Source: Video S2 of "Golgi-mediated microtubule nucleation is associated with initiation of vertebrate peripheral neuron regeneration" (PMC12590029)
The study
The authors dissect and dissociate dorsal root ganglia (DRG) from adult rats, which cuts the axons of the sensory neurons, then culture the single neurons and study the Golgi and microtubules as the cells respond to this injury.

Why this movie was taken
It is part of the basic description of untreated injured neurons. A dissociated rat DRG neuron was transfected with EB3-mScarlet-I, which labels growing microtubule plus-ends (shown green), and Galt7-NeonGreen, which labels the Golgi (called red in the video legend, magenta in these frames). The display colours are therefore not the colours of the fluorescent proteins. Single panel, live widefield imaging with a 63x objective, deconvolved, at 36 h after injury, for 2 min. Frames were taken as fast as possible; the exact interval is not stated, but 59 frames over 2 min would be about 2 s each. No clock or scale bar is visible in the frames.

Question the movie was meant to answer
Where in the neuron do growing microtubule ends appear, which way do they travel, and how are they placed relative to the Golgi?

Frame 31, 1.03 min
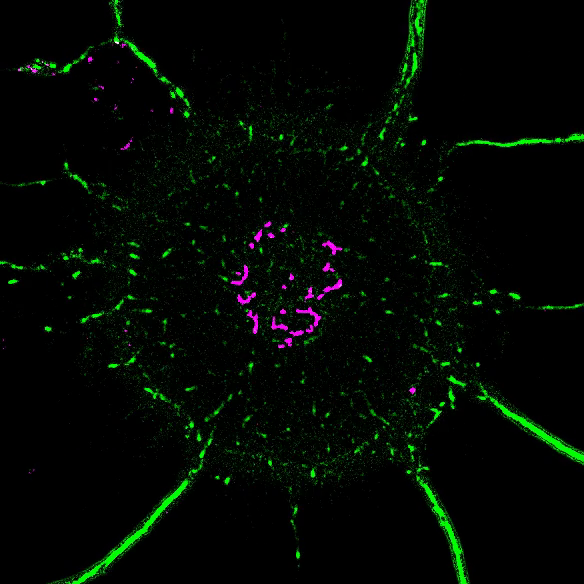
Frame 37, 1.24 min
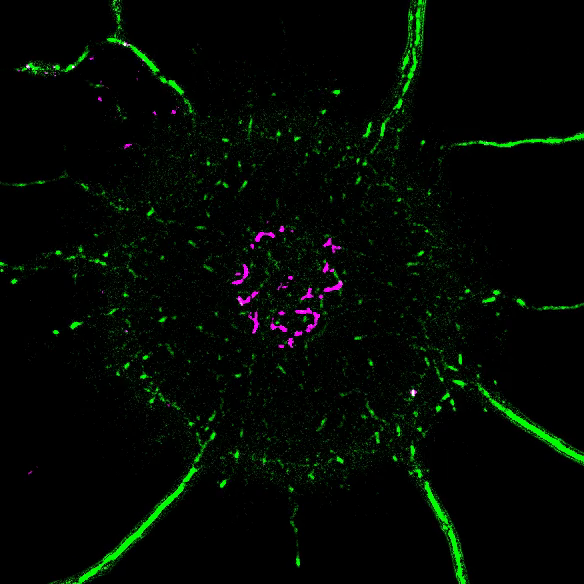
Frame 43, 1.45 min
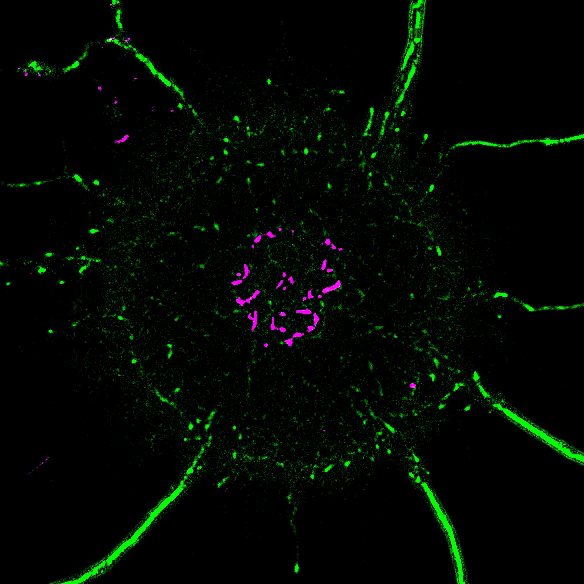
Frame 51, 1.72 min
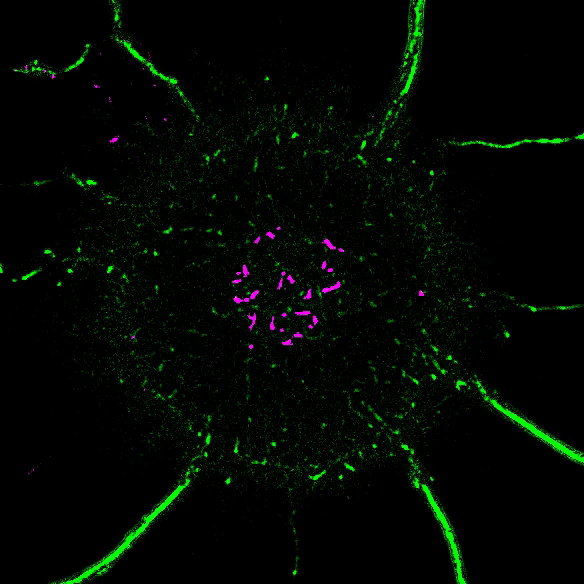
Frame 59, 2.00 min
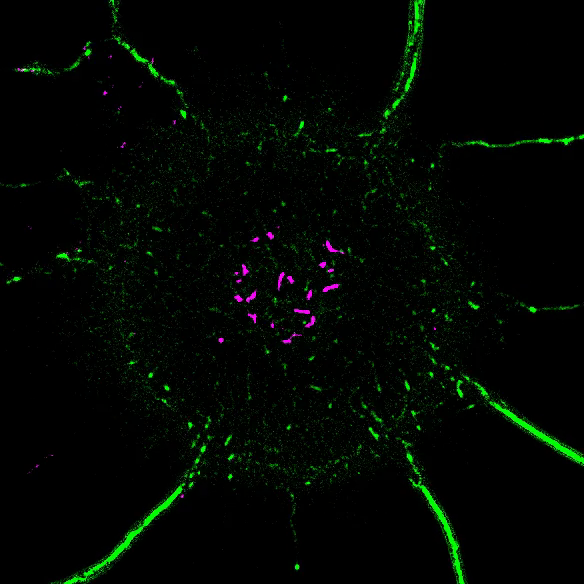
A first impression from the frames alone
Galt7 signal recurs at the branch point of the neurite where microtubules grow inward. Frames: Galt7 lies on or touching this neurite near its fork in several frames between about 1.07 and 1.66 min, sometimes overlapping EB3. A new soma-directed comet follows at 1.76-2.00 min. Earlier notes treated Galt7 flecks here as loose material. Knowledge: in fly dendrites, Golgi outposts at branch points have been proposed as microtubule nucleation sites, and this is disputed. Inference: a Golgi outpost or carrier at the fork could supply minus-ends outside the soma and explain the recurring inward growth. Loose material drifting over the neurite is a strong alternative, and the order in time is only suggestive.

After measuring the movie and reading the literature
Golgi-coloured flecks at fork probably belong outside
Golgi-coloured flecks do recur where this nerve-cell branch forks, but in this one movie they move across the branch independently of it, and the inward-growing microtubules do not start nearer to them than chance predicts.

The deciding tests, a z-stack and a gamma-tubulin or second Golgi label, are not available, so whether the flecks lie inside the neurite is not shown directly. What follows concerns one fork in one cell.

Galt7-channel flecks do recur beside the fork: in 17 of 20 frames from 12 to 31 and 17 of 28 from 32 onward. They lie about 0.5-1 um to the soma side.

They probably do not belong to the neurite. In frames 3-10 a curved band lies detached below the fork, at the edge of a roundish cluster between the two branches; by frames 12-18 it has reached the neurite. Relative to the EB3 midline, 33 of 37 flecks are on the cluster side in frames 12-41, but only 1 of 12 after frame 41. During this time the flecks and the neurite midline moved in opposite directions by about 4 px each. Cargo within a 5-px-wide process should move with it. Against this, 12 of 25 late flecks lie within the neurite's half-width, the circular outline fits loosely, and some flecks appear to move along the shaft.

The body itself is unidentified. Its signal declines faster than the soma Golgi (0.25 against 0.59), but by loss of flecks rather than dimming of each, so bleaching autofluorescence is not established. The paper's Fig. S1 shows GM130-positive clusters of other cells against neurons, and Fig. 1C shows the cluster without comment.

Inward and outward EB3 tracks both occur at this neurite base. My first analysis placed inward starts 59-118 px from the fork, but its region excluded the fork; retracking the whole shaft finds starts from 11 px onward. The useful test is proximity to Galt7: for 15, 16 and 10 inward tracks at three settings, mean start-to-Galt7 distance was 22.4, 26.5 and 21.0 px against 21.6, 22.7 and 21.3 by chance (p = 0.62, 0.90, 0.50). One start per setting fell within 5 px, as expected. The late comet named by the first reader starts 84 px from the fork and 30 px from Galt7. Tracks in the dense shaft are unstable, so this is absence of support rather than disproof of local nucleation.

Among opened movies only mmc4 has Galt7, too coarse to test. Figs 4D and 5D add no fork signal. Rare inward comets in DRG neurites are published (PMC12876149), and outpost nucleation is a disputed idea from fly dendrites (PMC11128279). Nothing new is established; the lesson is that neighbouring material in widefield images can pass for an organelle in a neurite.

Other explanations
1. Golgi outpost or carrier in the neurite that supplies inward microtubules, about 4%. For: 12/25 late flecks on-axis; one inward start 0.7 px from a fleck (frame 40, two of three settings); some inward tracks start 11-40 px from the fork. Against: start-to-Galt7 distances equal chance at all three settings; flecks and neurite move oppositely; that fleck is beside the shaft by frame 42. The test has low power and gamma-tubulin was not labelled here.
2. Galt7 carriers or endosomes in the neurite, no nucleation role, about 12%. For: flecks move along the shaft in frames 20-30 (kymograph arc 50-75 px) and occur at the left swelling. Against: off-axis positions.
3. EB3 bleed-through as sole cause, about 4%. For: faint neurite outline in the Galt7 channel. Against: many flecks lie where green is low.

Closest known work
- Nearest: PMC12876149 (opened at passages): EB3 in regenerating adult DRG neurites; 98% anterograde, rare retrograde. Same: inward comets in DRG neurites. Differs: no Golgi marker; our movie gives more inward tracks, but at the base of one short branched neurite with unstable tracking.
- PMC11128279 (opened at passages): outpost nucleation in fly dendrites reviewed and challenged; most outposts lack gamma-TuRC. Same idea, other system.
- PMC7067398 (opened at passages): fly branch points nucleate at endosomes; overexpressed Golgi marker leaked into them.
- PMC7394546 and PMC11850000: abstracts only, not opened.
Left as new: nothing established.

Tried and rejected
- My claim that inward comets begin 59-118 px from the fork: withdrawn; the tracking region imposed it (a check against).
- Autofluorescence as the stated cause: withdrawn; surviving flecks keep their brightness.
- Kymograph comet directions: path-sensitive, not used for counts.
- Circle fit: loose, not used as proof.
- Time-shifted overlap: little lag dependence, low power.
- Frame 40 start beside Galt7: one event, as expected by chance (p about 0.6-0.7).
- Not possible here: z position, second Golgi marker, gamma-tubulin.

